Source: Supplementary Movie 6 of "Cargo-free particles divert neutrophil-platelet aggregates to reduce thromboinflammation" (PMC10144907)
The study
The authors give cargo-free polymer particles to blood flowing over inflamed endothelium in vitro and to mice with systemic inflammation, and examine platelet and neutrophil adhesion to the vessel wall.

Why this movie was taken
It is a neutrophil-depletion condition without particles. A 3-4-week-old female C57BL/6 mouse received a depleting anti-Ly6G antibody a day earlier and again with the labelling antibodies, plus intraperitoneal LPS (5 mg/kg). About 3 h after LPS, the anaesthetised mouse's exteriorised mesentery was filmed by intravital microscopy (25x oil objective, merged brightfield and fluorescence); the vessels chosen were about 150 µm wide. Blue: Ly6G antibody (Brilliant Violet 421), neutrophils. Red: anti-GP1b antibody (DyLight 649), platelets. Green is used for particles in other movies; none were given here, and the source of the green seen is not stated. Single panel, 60 frames; the printed clock runs from 0 to 47.7 s, about 0.8 s per frame (the methods state 100 ms). Scale bar 10 µm.

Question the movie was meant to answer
How do labelled platelets and any labelled neutrophils behave in a mesenteric vessel under these conditions, and do any stay attached to the wall?

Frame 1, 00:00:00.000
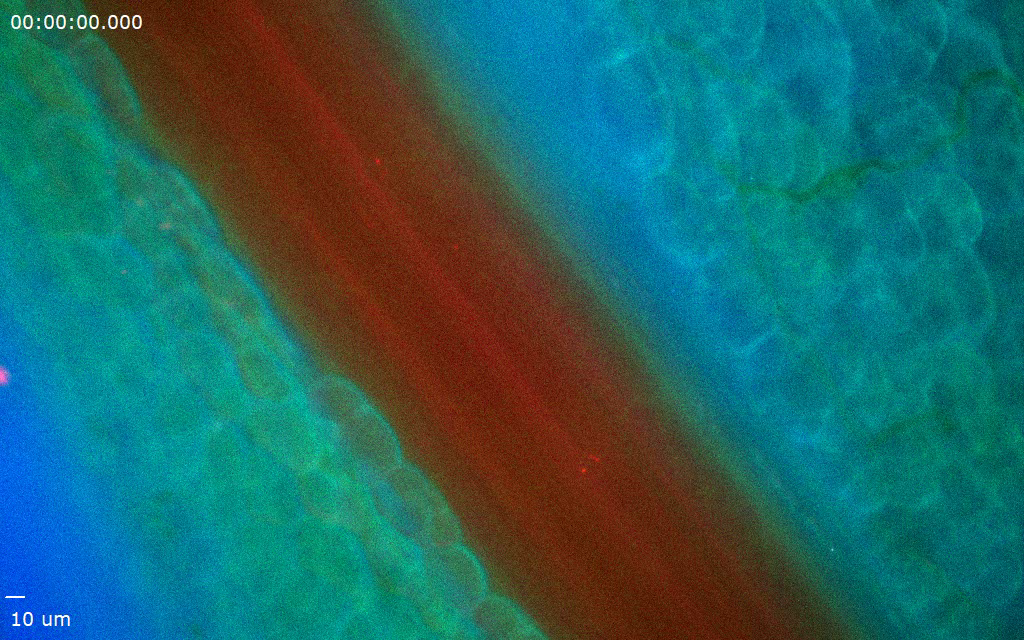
This is a mesenteric vessel carrying blood through fat, with large rounded adipocytes packed along both sides and a thin, probably capillary-sized vessel threading the fat on one flank. Normally, quiescent endothelium lets platelets and neutrophils pass. LPS, sensed through TLR4 by endothelium and leukocytes, is known to drive P- and E-selectin display and von Willebrand factor release: selectins slow leukocytes into rolling before integrins arrest them, while platelets can tether through GP1b to von Willebrand factor or to adherent leukocytes. Removing neutrophils asks how much platelet attachment remains without them.

About three hours after LPS, the vessel is open and apparently perfused: GP1b signal fills the lumen as long streaks parallel to the wall, as expected of platelets moving far during one exposure. A few compact GP1b spots stand out, probably single platelets or tiny clusters that are slow or held on the wall facing the objective; one frame cannot prove attachment. Some of them instead rim a round, GP1b-free body about 7 µm across, probably a leukocyte carrying platelets. No thrombus is evident.

That body gives no Ly6G signal, and no discrete Ly6G-positive cell appears in the lumen, consistent with depletion. It could be a monocyte or another Ly6G-negative leukocyte, but a surviving neutrophil is not excluded, because the depleting antibody can mask surface Ly6G (PMC7265525). The diffuse signal in that channel over the surrounding tissue is probably background or autofluorescence, not neutrophils.

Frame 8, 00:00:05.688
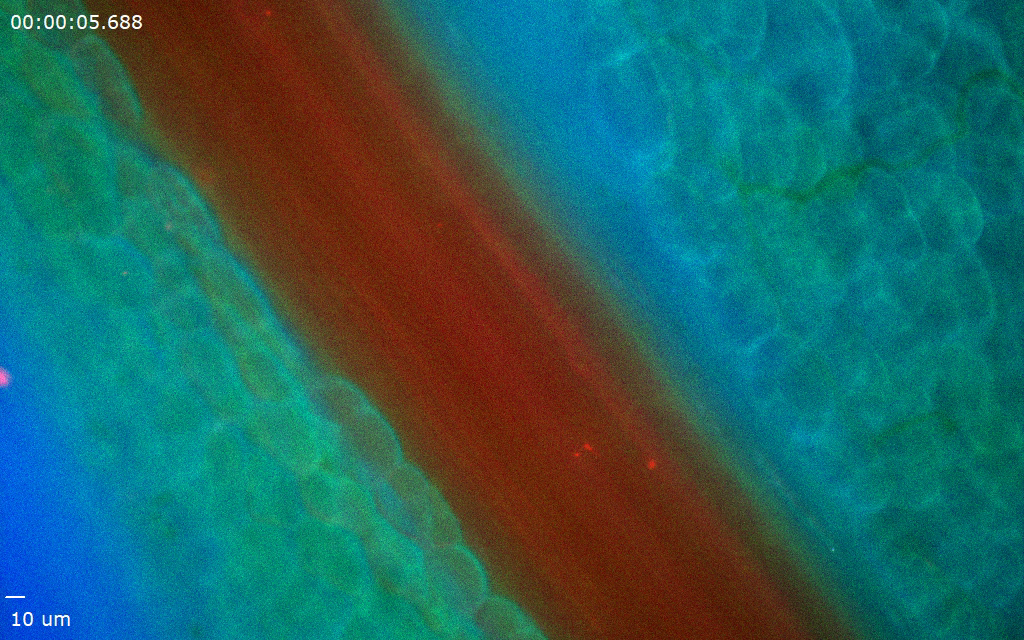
The wall slows cells at two very different speeds: a leukocyte rolls past while platelets creep. The GP1b-free body rimmed by GP1b spots travels about 88 µm in the first 4 s, near 22 µm/s, before leaving the field. That is within the range of selectin-mediated rolling (mean 33 µm/s in mouse cremaster venules, PMC3102115), so it is probably a rolling leukocyte carrying platelets. It shows no Ly6G signal.

Two GP1b spots that begin about 9 µm apart each move 8-9 µm along the vessel in 5.7 s and draw closer together, so they are probably separate platelets tethered independently. A fainter single spot goes about 14 µm the same way, while the adipocytes stay still, so tissue drift does not explain it. At 1.5-2.5 µm/s, these platelets are probably restrained by short-lived bonds. In other work, GP1b binding von Willebrand factor under shear produces this slow translocation; P-selectin contacts could also contribute.

A blurred GP1b body at the near vessel edge stays in place from 0.8 to 5.7 s, probably a platelet cluster or platelet-covered cell held above or below focus. A new GP1b spot near the pair holds its place through the last two frames, too briefly to show firm adhesion. No discrete Ly6G-positive cell accompanies any of these platelets.

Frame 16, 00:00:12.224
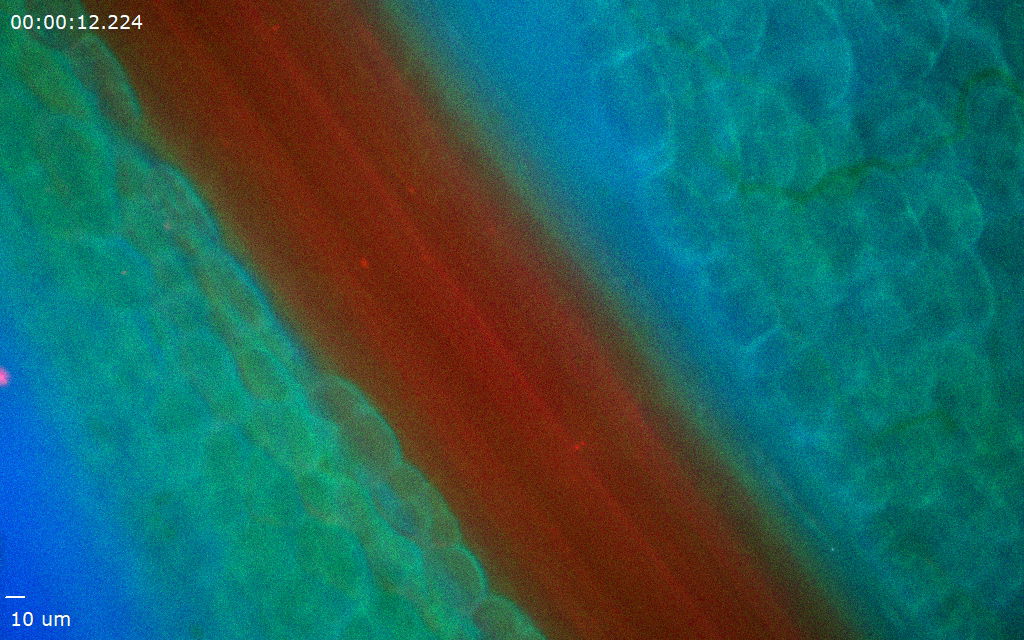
Restraint now differs from one platelet to the next. The close GP1b pair has almost stopped, each member shifting only about 3-4 µm in 6.5 s, well below its earlier pace, and the two have drawn together to about 4 µm apart. Their bonds have probably become more numerous or longer-lived, perhaps through integrin αIIbβ3, which in other work stabilises GP1b-tethered platelets; nothing here reports that integrin.

A fainter single platelet or tiny cluster farther along in the direction of movement keeps translocating, about 23 µm along the axis, near 4 µm/s and somewhat slower later, as expected if bonds break about as often as they form. The brighter spot beside the pair is not evident at 6.5 s, but one lies within 2 µm of its place at 7.3 s and is then gone, so the same platelet passed in and out of view or that place caught another. Another spot appears farther along and stays put for the last two frames, too briefly to call adherent.

A second GP1b-free round body with a faint GP1b rim enters near the far edge and covers about 60 µm from 9.0 to 12.2 s, near 18 µm/s, so another probable leukocyte is rolling without Ly6G signal. The blurred body at the near edge is gone by 6.5 s. The lumen still streaks with platelets, and the held pair gathers no visible aggregate.

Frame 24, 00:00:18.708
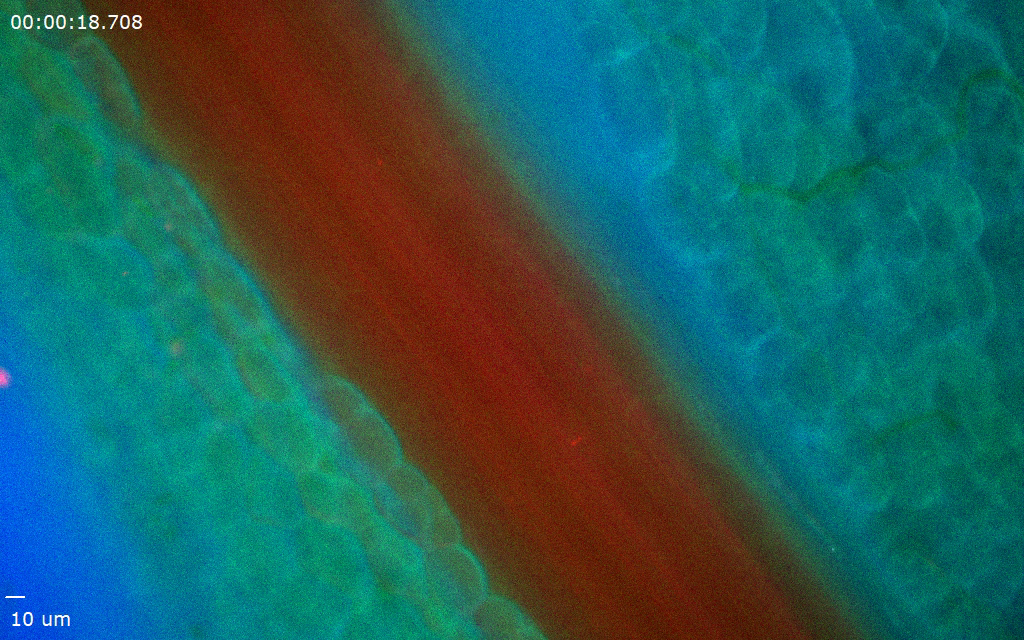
The held platelet pair now captures other platelets but does not keep them. Its GP1b signal starts to grow at 13.0 s, reaches about six times its earlier level at 14.7 s as several spots packed together on its downstream side, is down to three spots at 16.3 s, and is a pair again by 17.1 s. The separate spots make capture of passing platelets likelier than a focus change alone. Loss within about 3 s suggests weak bridges, perhaps GP1b-von Willebrand factor, without the sustained αIIbβ3-fibrinogen crosslinking known to consolidate a thrombus. The pair itself creeps only about 2-3 µm in 6.5 s, so the added load did not tear it off.

The fainter platelet still translocates, about 21 µm at 3.2 µm/s. One 0.8 s step of about 7 µm comes with a brief brightening, perhaps another platelet touching or passing it; otherwise its advance is fairly steady, as expected of many short bonds forming and breaking in turn.

The GP1b-free round cell near the far edge rolls on about 40 µm until it is lost at around 14.7 s. The recently stationary spot farther along is gone within a second, so it was only transiently held. Still no discrete Ly6G-positive cell appears.

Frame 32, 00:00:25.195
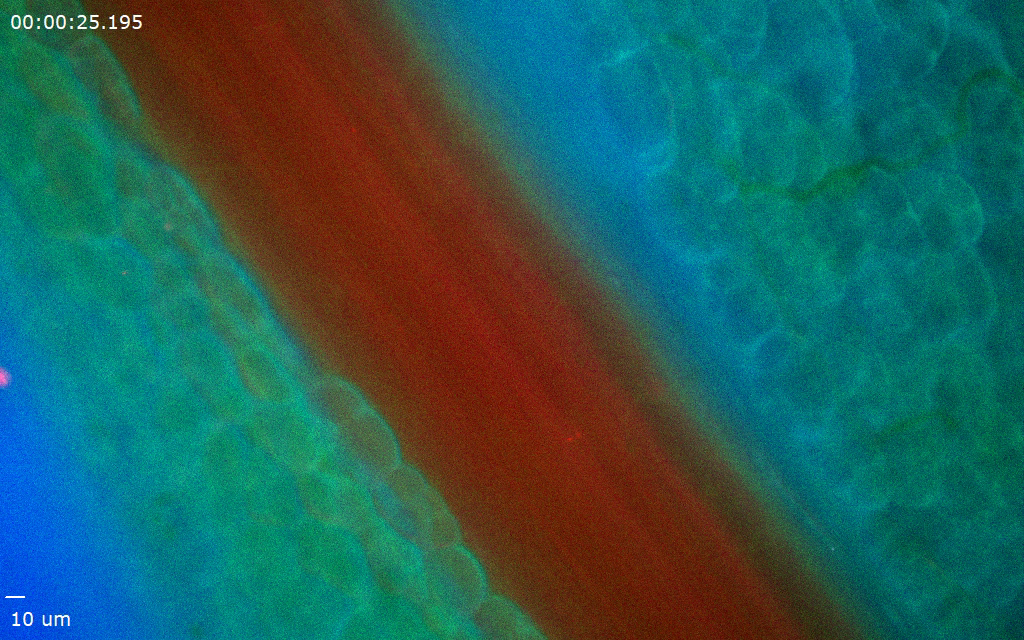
The platelet pair remains restrained but is still not fully arrested. It creeps only about 2-3 µm in 6.5 s, in the same direction as before and at nearly the pace of the previous interval, while the adipocytes stay still. Its two GP1b spots open slightly, from about 4 to 5 µm apart. Since they also began farther apart, the platelets are probably tethered separately on one patch of wall rather than fused into a pair. The steady slow creep suggests bonds that share the load and turn over gradually; it gives little support to a switch to firm αIIbβ3-mediated arrest.

The pair recruits no lasting partners this time. Other GP1b spots appear elsewhere in the lumen around 22-24 s, but none can be followed as a held platelet, so they are probably passing platelets or very brief contacts. The fainter translocating platelet, by contrast, stays on the wall: it advances another 21 µm at 3.3 µm/s, almost unchanged from before. Bonds that neither strengthen nor fail over 25 s suggest a platelet still rolling on fast-turning contacts, unlike the nearly stopped pair beside the same stream.

Platelets still stream past, no thrombus forms, and no discrete Ly6G-positive cell is visible at the pair.

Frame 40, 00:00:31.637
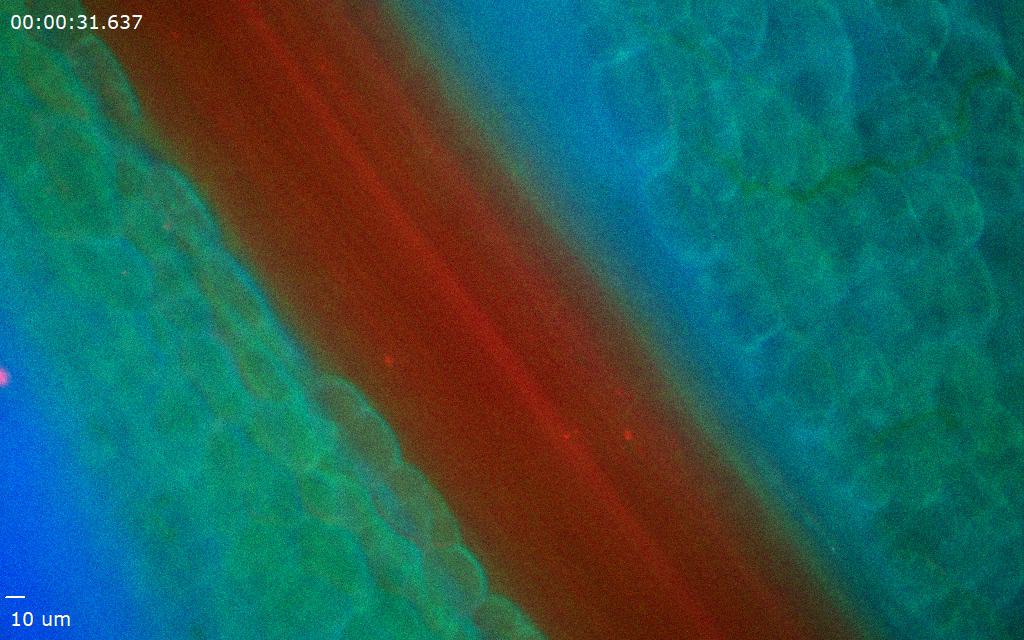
The wall still holds the platelet pair while capturing other platelets only briefly. The pair creeps about 2 µm in 6.4 s, in the same direction and at roughly the same pace as before, so its bonds are probably still turning over under load rather than locking. The fainter platelet keeps rolling, about 35 µm in all, but nearly half of that is one 17 µm step at 30.0 s, as if its bonds let go and caught again; a different platelet on the same line is also possible.

Nearer the far vessel edge, another GP1b spot keeps its place from 27.6 to 28.4 s and is gone by 29.2 s, probably a short tether that broke. At 29.2 s several spots appear at once, one about 12 µm from the pair, but none remains there at 30.8 s. Those visible now are new and cannot yet be called adherent.

A bright GP1b streak now crosses the whole visible lumen, over the pair. If it is one platelet or small cluster rather than several in file, it covered about 400 µm in at most 0.8 s, more than a thousand times the pair's speed. The pair neither detaches nor visibly grows, and no discrete Ly6G-positive cell appears in the lumen.

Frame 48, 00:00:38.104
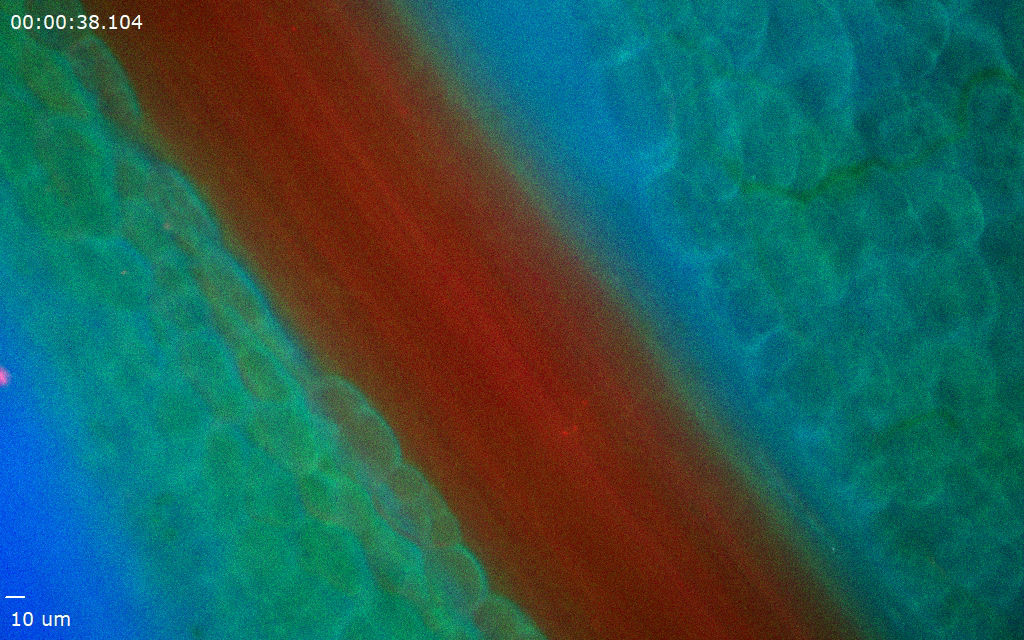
The wall still holds the platelet pair, now for about 38 s, while a leukocyte rolls in beside it. A round GP1b-free body rimmed by GP1b signal enters near the far edge at 34.9 s and covers about 55 µm by 38.1 s, near 17 µm/s. It gives no Ly6G signal, so it is probably a monocyte or other Ly6G-negative leukocyte, or a neutrophil whose Ly6G is masked. The pair creeps about 2 µm or less in 6.5 s and its GP1b signal does not visibly grow, so captured platelets are not building on it. The fainter platelet rolls on another 25 µm or so.

The two other spots left open in the last note did not become adherent. The one nearer the near edge is gone by 32.5 s. The one about 30 µm from the pair is not evident at 32.5 s, but a spot lies within a few micrometres of that place at 34.1, 34.9 and again 36.5 s. Either one loosely held platelet moved in and out of focus, or a small reactive patch, perhaps with von Willebrand factor, caught more than one; coincidence is less likely with each return.

Farther along, near the far edge, a GP1b spot appears at 36.5 s, holds its place at 37.3 s and is still faintly there at 38.1 s. Platelets still stream through the open lumen, with no discrete Ly6G-positive cell there.

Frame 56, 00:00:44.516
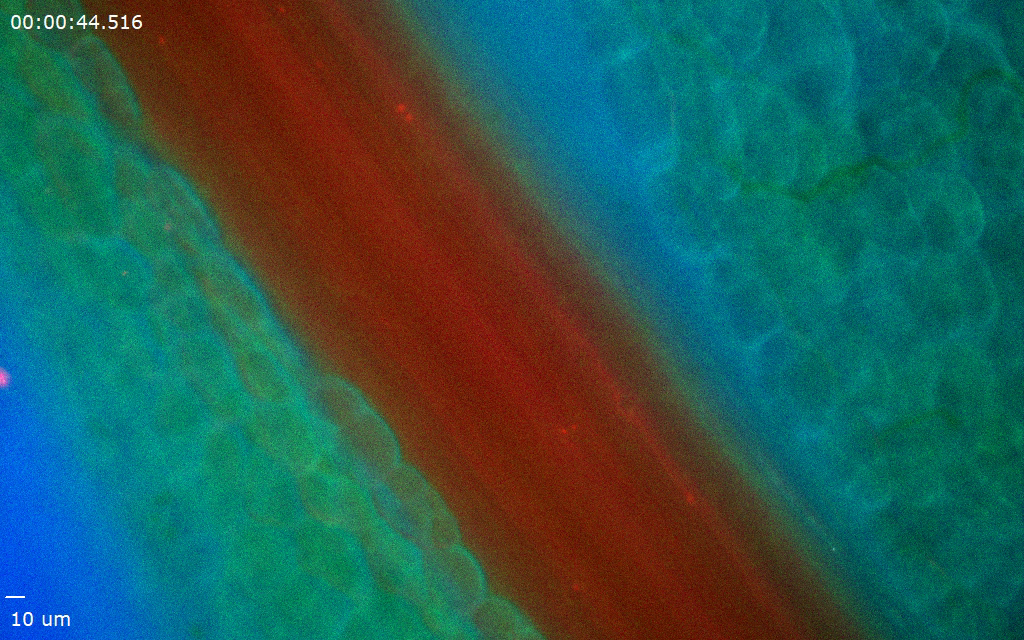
The wall now holds platelets again at the place near the far edge where a spot had just been held. A GP1b spot lies there at 40.5 s, is not evident at 41.3 s, and is present in every frame from 42.1 s; by 44.5 s two spots sit about 6 µm apart. Returns within 2-3 µm of one place show restraint, probably on a small patch bearing von Willebrand factor or P-selectin that caught more than one platelet. A held platelet may also have captured the second, or one pair may only now be resolved by a change in focus.

The GP1b-rimmed, Ly6G-negative leukocyte slows, covering about 65 µm in 6.4 s, near 10 µm/s, so its selectin bonds are probably becoming more numerous or longer-lived. GP1b spots lie against its upstream side at 39.7 s and close by at 42.9 s, probably platelets touching it briefly. At 43.7 s another moving GP1b spot enters near the near edge beside a smaller GP1b-free gap, perhaps a second such cell.

The old pair moves about 1 µm, so its creep is barely measurable, and it does not visibly grow. The fainter platelet also slows, to about 2 µm/s.

No discrete Ly6G-positive cell lies at either site, so visible neutrophils are not needed for this sparse platelet holding.

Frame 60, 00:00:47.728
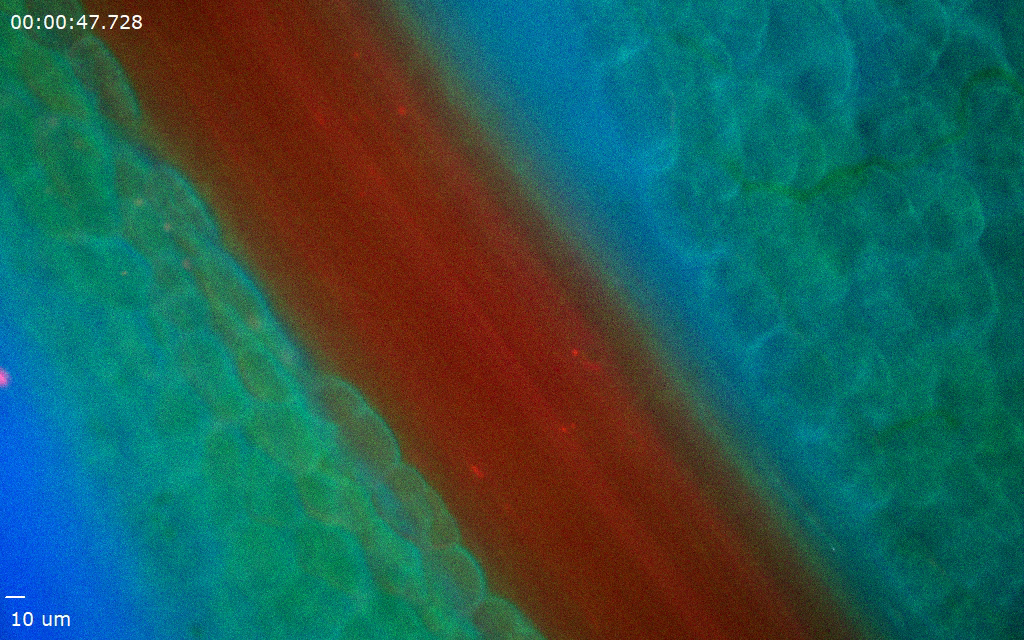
Platelets and leukocytes now show a range of wall interaction. The GP1b-rimmed round body keeps rolling, about 29 µm in 3.2 s or 9 µm/s, roughly half its speed on entry. Its GP1b-free core of about 7 µm and its persistence over many frames make it a cell, probably a leukocyte, rather than a defocused platelet. Sharp GP1b spots against it at 47.7 s are probably platelets binding it; P-selectin on activated platelets is known to bind PSGL-1 on monocytes (PMC3192052). It has no Ly6G signal, which fits a monocyte but does not exclude a masked neutrophil.

Near the near vessel edge, the GP1b spot that recently entered travels about 80 µm in 3.2 s, at a steady 25 µm/s in the direction of the pair's creep. A small GP1b-free gap beside it is seen only in some frames, so it may be a platelet carried by another rolling leukocyte, or a platelet rolling or drifting alone beside the wall.

The old pair shifts about 1 µm in 3.2 s, near 0.3 µm/s, no slower than in the previous intervals, so it is still creeping rather than arrested. At the second site, two spots shift back and forth a few micrometres and only one remains clear, so that hold is looser. The fainter rolling platelet is last seen near the end of the visible vessel at 45.3 s. Neither held site grows into a thrombus.

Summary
LPS-activated endothelium is known to display selectins and von Willebrand factor, which can slow platelets and leukocytes under flow. Here neutrophils were targeted for depletion, and a perfused mesenteric vessel carried platelets mostly as fast GP1b streaks. A few platelets interacted with the wall. Two, about 9 µm apart at first, drew together and stayed restrained from 0 to 47.7 s while slowing: about 9 µm of creep by 5.7 s, 3-4 µm by 12.2 s, 2-3 µm per interval to 25 s, then 1-2 µm. They caught several platelets at 13.0-16.3 s, lost them by 17.1 s and did not grow. Another platelet rolled about 156 µm in 45 s, near 3.4 µm/s, probably the same one throughout. From 36.5 s a site near the far edge held one or two platelets loosely, with gaps.

Leukocytes also rolled. Round GP1b-free bodies rimmed by GP1b signal moved at about 22 µm/s (0-4 s), 17-18 µm/s (9-14.7 s) and from 17 down to 9 µm/s (34.9-47.7 s), within the usual range for rolling, some carrying platelets. None gave Ly6G signal. No thrombus formed.

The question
The movie answers partly. Most platelets flow past, a few roll or creep, and one pair stays at the wall throughout, still creeping at 0.2-0.3 µm/s at the end (0, 12.2, 25.2, 38.1 and 47.7 s). Because it moved about 24 µm in total, "restrained" is safer than "firmly adherent". The second site (36.5-47.7 s) is too unsteady to count as stable adhesion.

No Ly6G-labelled neutrophil is seen flowing, rolling or attached in the lumen, whereas the study's LPS-only movie shows many Ly6G-positive spots, including cells that stay in place with platelets clustered on them. This fits depletion. The rolling cells here are probably monocytes or other Ly6G-negative leukocytes, but surviving neutrophils with masked Ly6G (PMC7265525) cannot be excluded. One mouse per movie cannot show how much depletion changed.

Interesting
1. Ly6G-negative leukocytes roll with platelets attached, so neutrophil depletion did not abolish leukocyte rolling or platelet carriage. That round cells roll is fairly certain; their identity is not. Labels for CD11b, Ly6C and intracellular or reporter-based neutrophil identity would decide.

2. The held pair slows without growing. Its bonds may strengthen while its surface stays poorly activated, or local shear may fall. Slowing is clear; the mechanism is a guess. Blocking GP1b, αIIbβ3 or P-selectin separately, with a non-blocking platelet label and flow-speed measurement, would separate these.

3. GP1b spots return to the same places, the far-edge site (36.5-47.7 s) and one about 30 µm from the pair (31.6-36.5 s), more often than randomly shuffled positions would. These may be small reactive patches of endothelium, although one platelet moving in and out of focus could look the same. Faster imaging with von Willebrand factor and P-selectin labels could test this.

4. Two small GP1b spots in the fat beside the near vessel edge keep their places from 0 to 47.7 s and could be platelets held in a microvessel. A fixed bright object at the tissue margin, apparently signalling in both the GP1b and Ly6G channels, could be a cell aggregate or autofluorescent macrophage. Persistence is certain, identity is not. Unlabelled controls, a perfusion dye and CD41 would help.

